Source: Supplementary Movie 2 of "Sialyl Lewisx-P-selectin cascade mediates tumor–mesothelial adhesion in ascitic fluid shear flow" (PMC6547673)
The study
The authors perfuse spheroids of ovarian cancer stem/tumour-initiating cells through a microfluidic chip to study how they interact with the peritoneal lining under slow flow like that of ascitic fluid, and which surface molecules are involved.

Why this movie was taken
It tests one candidate molecule, P-selectin. The channel is coated with primary human peritoneal mesothelial cells (HPMCs, not fluorescently labelled) that were incubated with a P-selectin blocking antibody before the assay. Spheroids of the metastatic stem cell population (M-CSCs; probably from the SKOV-3 line, though the caption does not say) are labelled with CMFDA CellTracker (green) and perfused at a shear stress of 0.05 dynes cm-2. No second marker is mentioned. Supplementary Movie 1 is the companion without this block. Single panel, fluorescence microscope, 4x objective, 1 image per second; the printed clock runs from 14 to 20 sec in the usable frames. Scale bar 100 µm. Flow direction is not stated.

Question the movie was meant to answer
How do the spheroids move over, or interact with, the mesothelial layer when P-selectin is blocked?

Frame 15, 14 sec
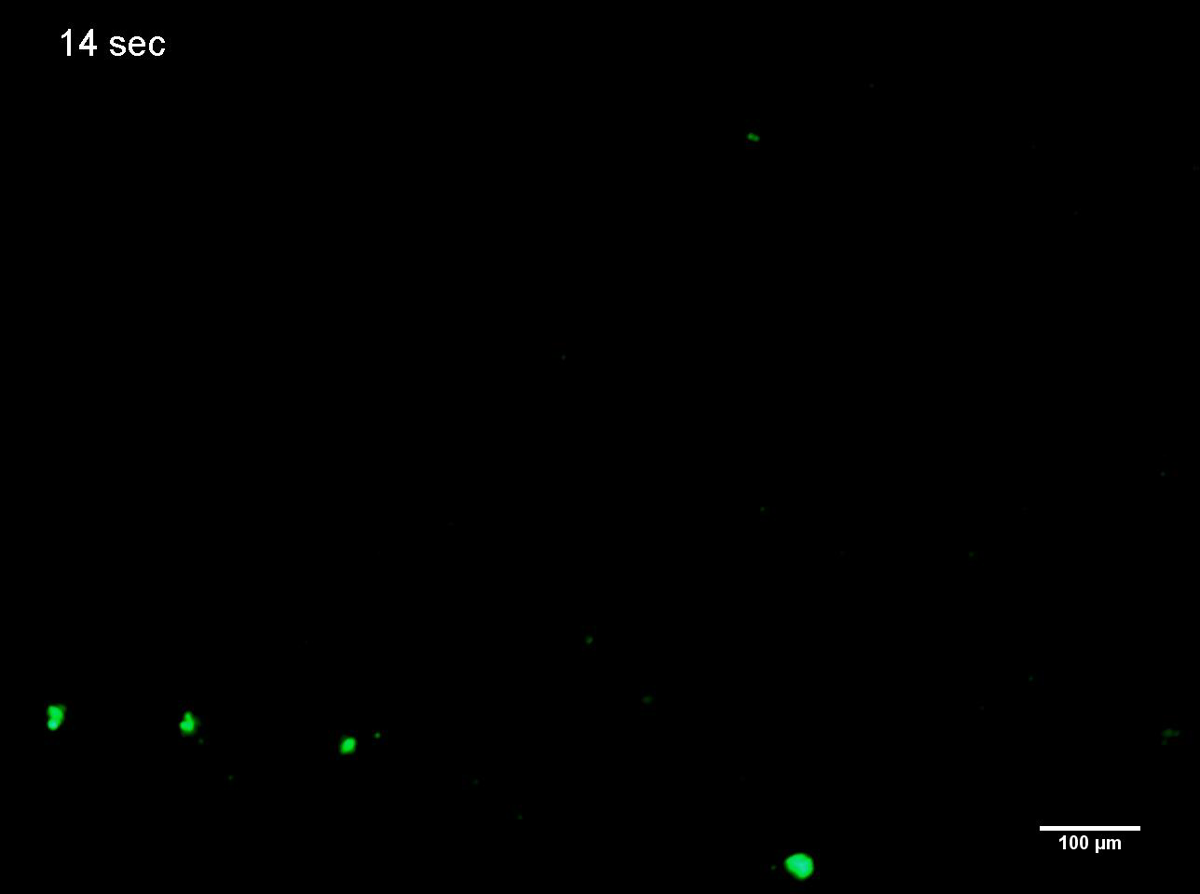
The system models how ovarian cancer spreads through the abdomen: tumour clusters drift in ascitic fluid and must catch on the mesothelial cells lining the peritoneum before they can seed it. In leukocyte capture on endothelium, P-selectin forms fast, short-lived bonds with glycosylated ligands on the passing cell, and their serial making and breaking slows the cell into rolling. The experiment asks whether mesothelial P-selectin brakes stem-cell spheroids in the same way, by blocking it with antibody before perfusion. The mesothelium is unlabelled, so the spheroids' movement must report any adhesion.

The tumour cells retain CMFDA, a dye that live cells trap after esterase cleavage. Four bright bodies are in view, roughly 15–30 µm across. Two have lobed outlines, so they are probably clusters of only a few cells, and the smallest could be single cells; the faint specks may be fragments or out-of-focus cells. The clusters lie well apart, with no sign of accumulation here.

One frame cannot show whether any is rolling, held or drifting. At this shear, assuming water-like viscosity, an unattached body this size near the wall should travel some tens of micrometres per second, so slower or halting motion would suggest remaining adhesion.

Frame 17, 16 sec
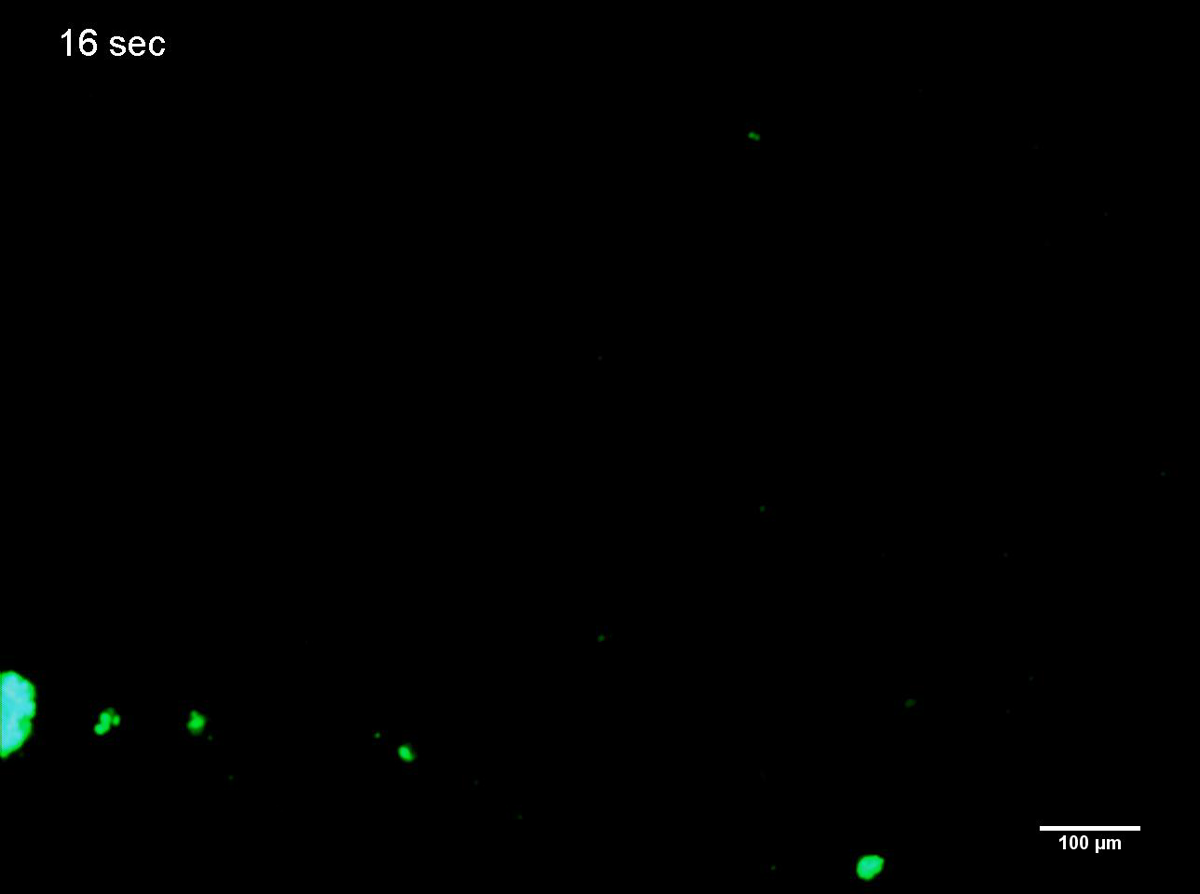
With P-selectin blocked, most tumour clusters are now being carried along the mesothelium, all in the same direction, which sets the flow from left to right. Three of the four bright bodies advance about 50–70 µm in two seconds, roughly 25–35 µm/s. That is within the rough range expected for unattached bodies near the wall, so little braking is needed to explain it. The lobed upstream cluster and the small oval body also change orientation. Shear turns free bodies too, so this alone does not show adhesive rolling.

The second cluster behaves differently: it creeps only about 8 µm and barely turns. It is probably held back by residual bonds, through unblocked P-selectin or other adhesion molecules, although lying closer to the wall could contribute. Several faint specks stay put, perhaps attached debris.

A true spheroid, at least 85 µm across and clearly multicellular, is entering upstream. Its larger size should expose it to faster fluid and greater drag, making its speed a stronger test of remaining adhesion.

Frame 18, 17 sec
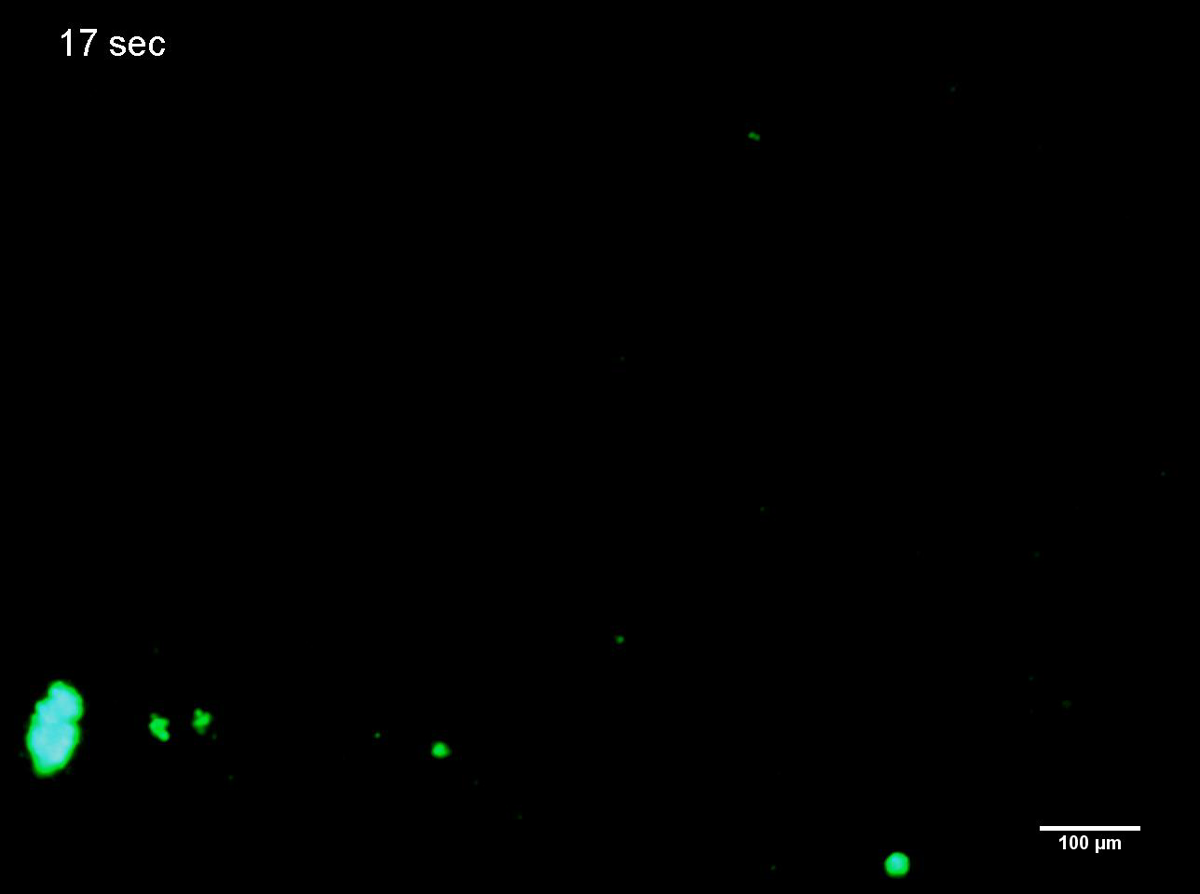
With P-selectin blocked, the mesothelium still does not stop the true spheroid, which is now fully in view at about 95 by 55 µm. Its bumpy, waisted outline suggests cells packed into two joined lobes. Its leading edge advances about 48 µm in one second, and its visible profile changes as though it is turning. Simple size scaling predicts a faster free body, nearer 75–100 µm/s. Close wall drag, a flattened shape or remaining weak bonds could explain the shortfall, and a single interval cannot separate them.

The lobed cluster ahead speeds up to about 54 µm/s and tumbles, so it may have lost a brief bond or lifted slightly into faster fluid. The two farther downstream keep drifting at roughly 27–34 µm/s. The slow cluster still creeps only about 6 µm, its nearby speck moving with it, so slow sliding or rolling on residual contacts remains plausible. The lobed cluster is closing on it, but they do not touch.

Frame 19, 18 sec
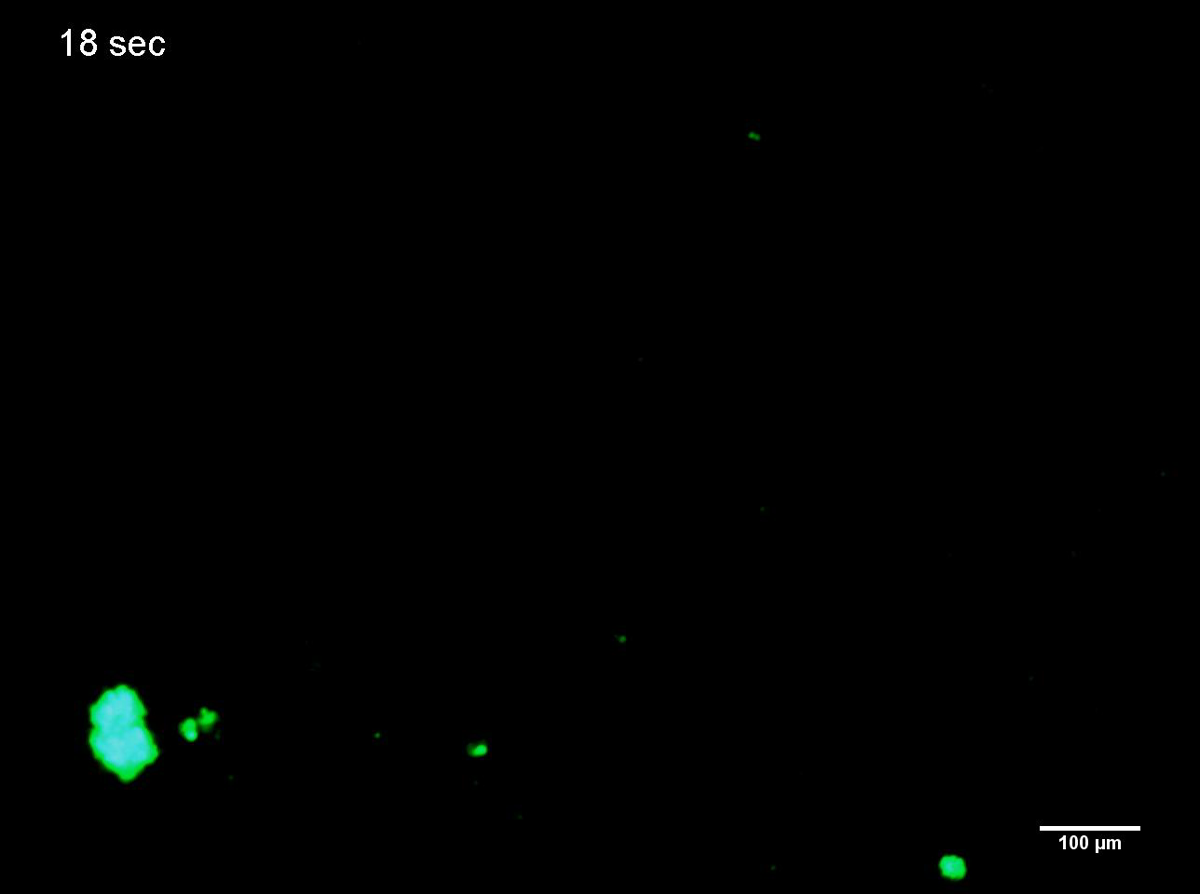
With P-selectin blocked, the mesothelium still does not capture the spheroid, which speeds up to about 68 µm/s. It turns enough to show its two joined lobes more broadly. The two downstream bodies also speed up, to roughly 39 and 55 µm/s, so a brief rise in flow or an uneven frame interval is likelier than each shedding bonds at once. The same shared rise means the spheroid's gain does not show that it has less braking. It is more than twice as wide as the rounder downstream body but only about 1.2 times as fast, less than size alone would predict for free bodies near the wall. Close wall drag, its flattened shape or weak residual bonds therefore remain possible.

Against that trend, the lobed cluster slows to about 30 µm/s as it reaches the slow cluster, which still creeps only about 6 µm. The two are now touching or nearly so, perhaps at different heights. The slower cluster may be obstructing it, or it may have formed its own brief bond with the mesothelium. Tumour clusters could aggregate this way, but one frame does not show cell–cell adhesion. The spheroid is closing on the pair, about 25 µm behind.

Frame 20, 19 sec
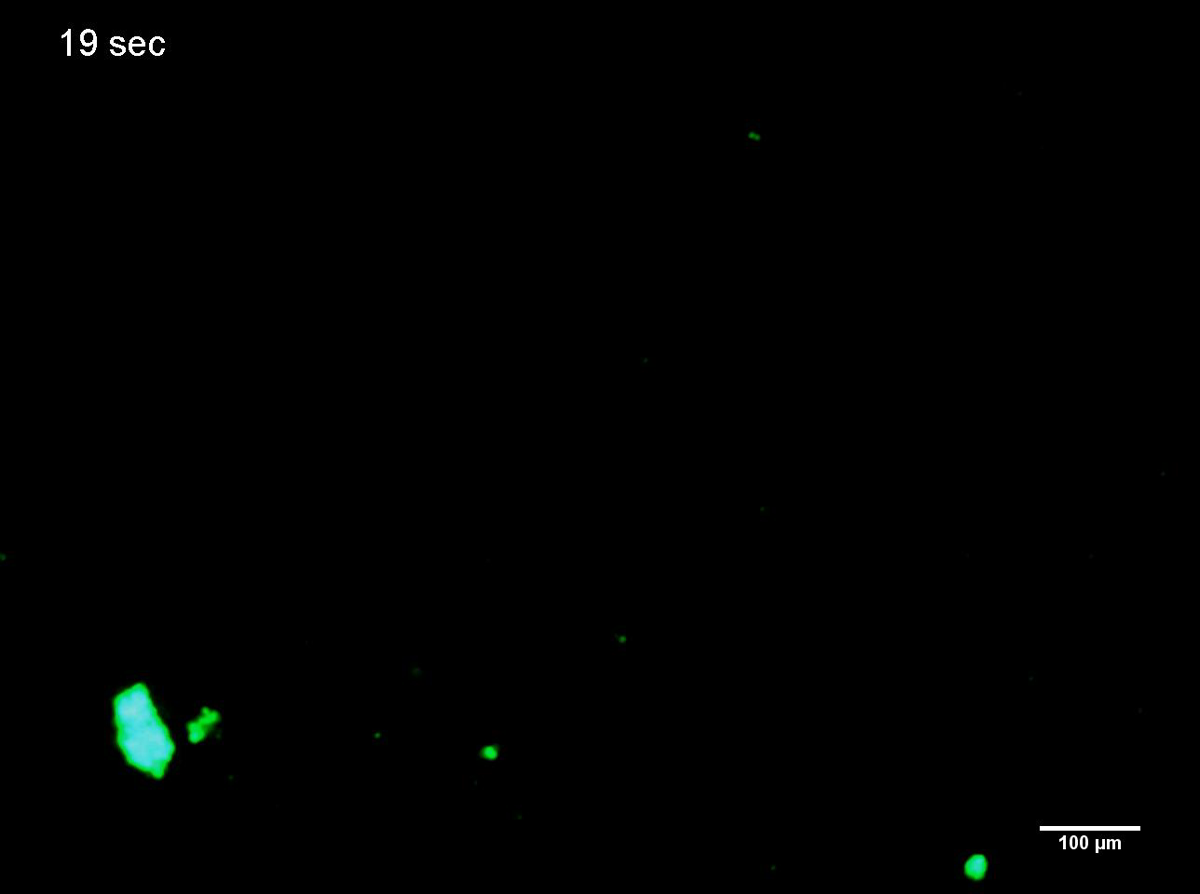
With P-selectin blocked, all the tumour bodies slow together, so reduced flow or a shorter real interval between frames explains this better than a sudden burst of adhesion. The spheroid's centre advances only about 20 µm, and the two bodies downstream about 11 and 24 µm, each well below the previous second although they are far apart. The spheroid falls behind the rounder downstream body in relative terms; weak bonds or crowding by the pair ahead could add to the slowdown. Its long axis tilts and its profile narrows, so it is still turning and is not firmly held.

The lobed cluster moves about 8 µm while the slow cluster barely advances, and their outlines now merge. They may be in contact, but overlap at different heights remains possible. The spheroid is about 13 µm behind them.

Since the carrying speed varies from second to second, a tumour body's speed relative to its neighbours is a better guide to braking than its absolute speed.

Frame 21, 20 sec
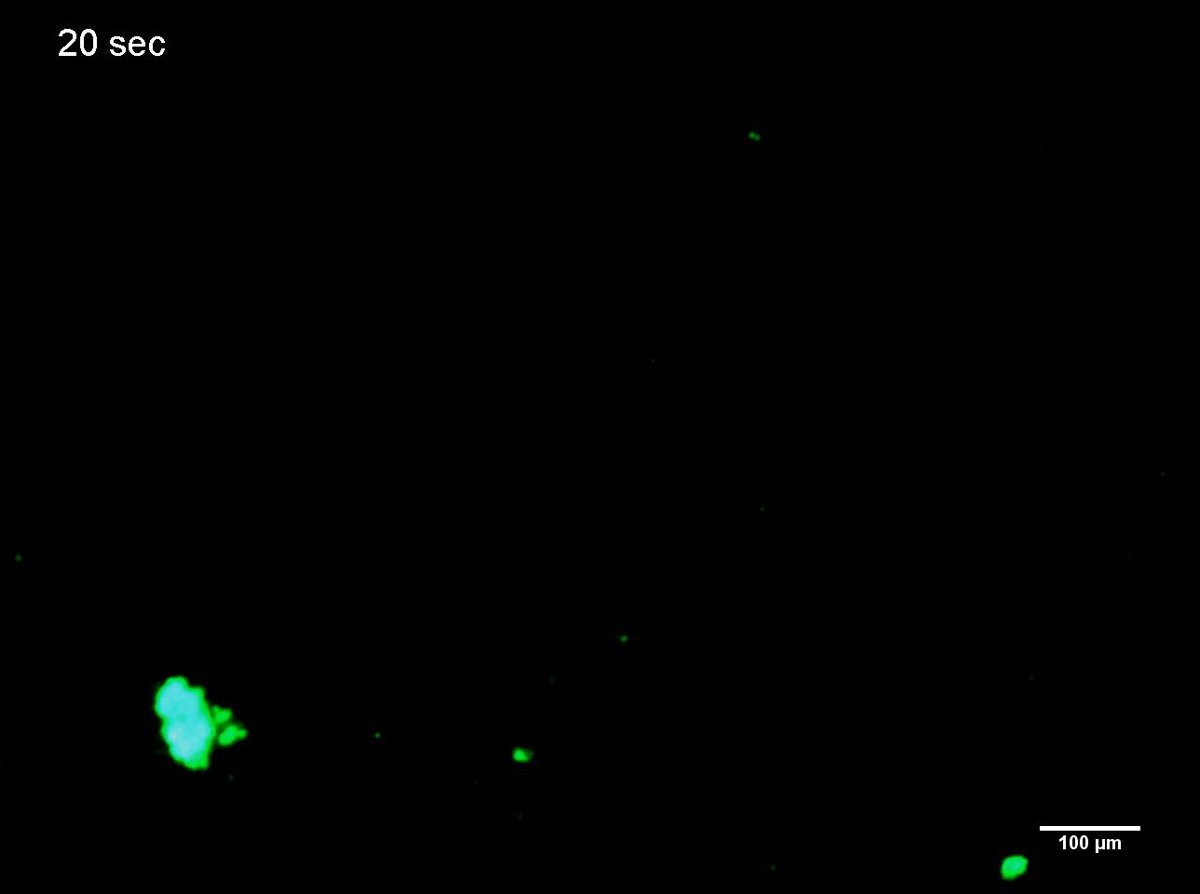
With P-selectin blocked, the mesothelium still lets the spheroid travel: its centre advances about 42 µm in this second while its outline changes, so it is still turning. The two downstream bodies move about 31 and 37 µm, recovering together, which supports uneven flow or frame timing over sudden bond changes. The spheroid again keeps pace with them, weakening the case that bonds were braking it a second ago.

The merged pair resolves again into two neighbouring bodies. Judging by position and the slow cluster's dimmer label, the lobed cluster has moved past the slow one, advancing about 34 µm against roughly 11 µm. That favours a passing encounter, but their centres are still only about 20 µm apart, so a loosely bound pair that has turned is not excluded. The slow cluster remains the best candidate for residual adhesion to the mesothelium. The spheroid now reaches it, and whether it touches or passes above is unclear.

No tumour cluster is seen to arrest firmly during these six seconds. That fits reduced capture, but showing P-selectin's contribution requires comparison with the unblocked movie.

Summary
Ovarian tumour clusters carried by slow fluid can seed the peritoneum only if bonds to the mesothelium overcome drag. Here mesothelial P-selectin is antibody-blocked, and the motion of the CMFDA-labelled tumour cells reports whatever adhesion remains. From 14 to 20 sec most clusters keep moving downstream: two separate bodies average about 36 and 29 µm/s, and a small lobed cluster about 29 µm/s. One neighbouring cluster averages only 5–6 µm/s. Earlier in the file it travelled at 20–30 µm/s, so it slowed within view and may have gained residual bonds.

A spheroid of about 95 by 55 µm enters by 16 sec, turns as it travels and is not held through 20 sec. From 18 to 20 sec it covers about 65 µm, matching the rounder downstream body. Shared slowing at 19 sec and recovery at 20 sec point to uneven flow or frame timing, not bonding. The lobed cluster meets the slow one at 18–19 sec and moves past it, and the spheroid reaches the slow one at 20 sec.

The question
With P-selectin blocked, the spheroid travels over the mesothelium while turning and does not arrest. The 18, 19 and 20 sec frames show this best. Three smaller bodies also keep travelling, while one cluster creeps, so some adhesion may survive the block.

The unblocked companion supports a braking role. There, spheroids about 50–65 µm across average roughly 27–33 µm/s in the first 12 seconds and 7–27 µm/s later, and a body at the upstream edge stays almost fixed. In the blocked file, a 55 µm spheroid averages 54 µm/s early, and two of about 55–80 µm average 40–45 µm/s later. A smaller body of about 29 µm moves at 36 µm/s without block and one of similar size at 39 µm/s with it, so faster flow alone is an unlikely explanation. Other work reports P-selectin on peritoneal mesothelium, and that blocking it had the largest effect among the selectins on tumour–mesothelial interaction under flow [PMC7463917].

The answer is still partial. These are two movies with few spheroids; turning fits free tumbling or weak rolling, and heights above the unlabelled mesothelium are unknown. An isotype-antibody control and many more spheroids are needed.

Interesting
The spheroid may pick up the slow cluster. After 20 sec the lobed cluster draws clear ahead while the slow one is lost against the spheroid. Once the spheroid passes, no body remains on the mesothelium where the slow cluster had been; a blurred body appears at the spheroid's rear at 25 sec and at its front at 28–29 sec, as a bound cluster carried round by a rolling spheroid would. Confidence is moderate to low, because identity is lost during overlap. Two-colour clusters and fast side-view imaging, with cadherin blocking, would test this.

The spheroid may still brake briefly despite the block. From 21 to 23 sec it makes only about 6–15 µm/s, while the rounder downstream body keeps 36–40 µm/s; it then runs at about 65 µm/s. A short-lived bond, through unblocked P-selectin or another receptor, or drag from the slow cluster could explain this. Confidence is low; integrin or CD44 blocking could separate them.

A faint speck drifts about 33 µm from 14 to 18 sec and pauses until 20 sec, but then moves again and stops only after about 26 sec. Over the whole file it advances in steps at about 6 µm/s, so it looks like a small cell fragment making repeated, reversible contacts. Its identity is uncertain; nuclear and membrane dyes would test it.

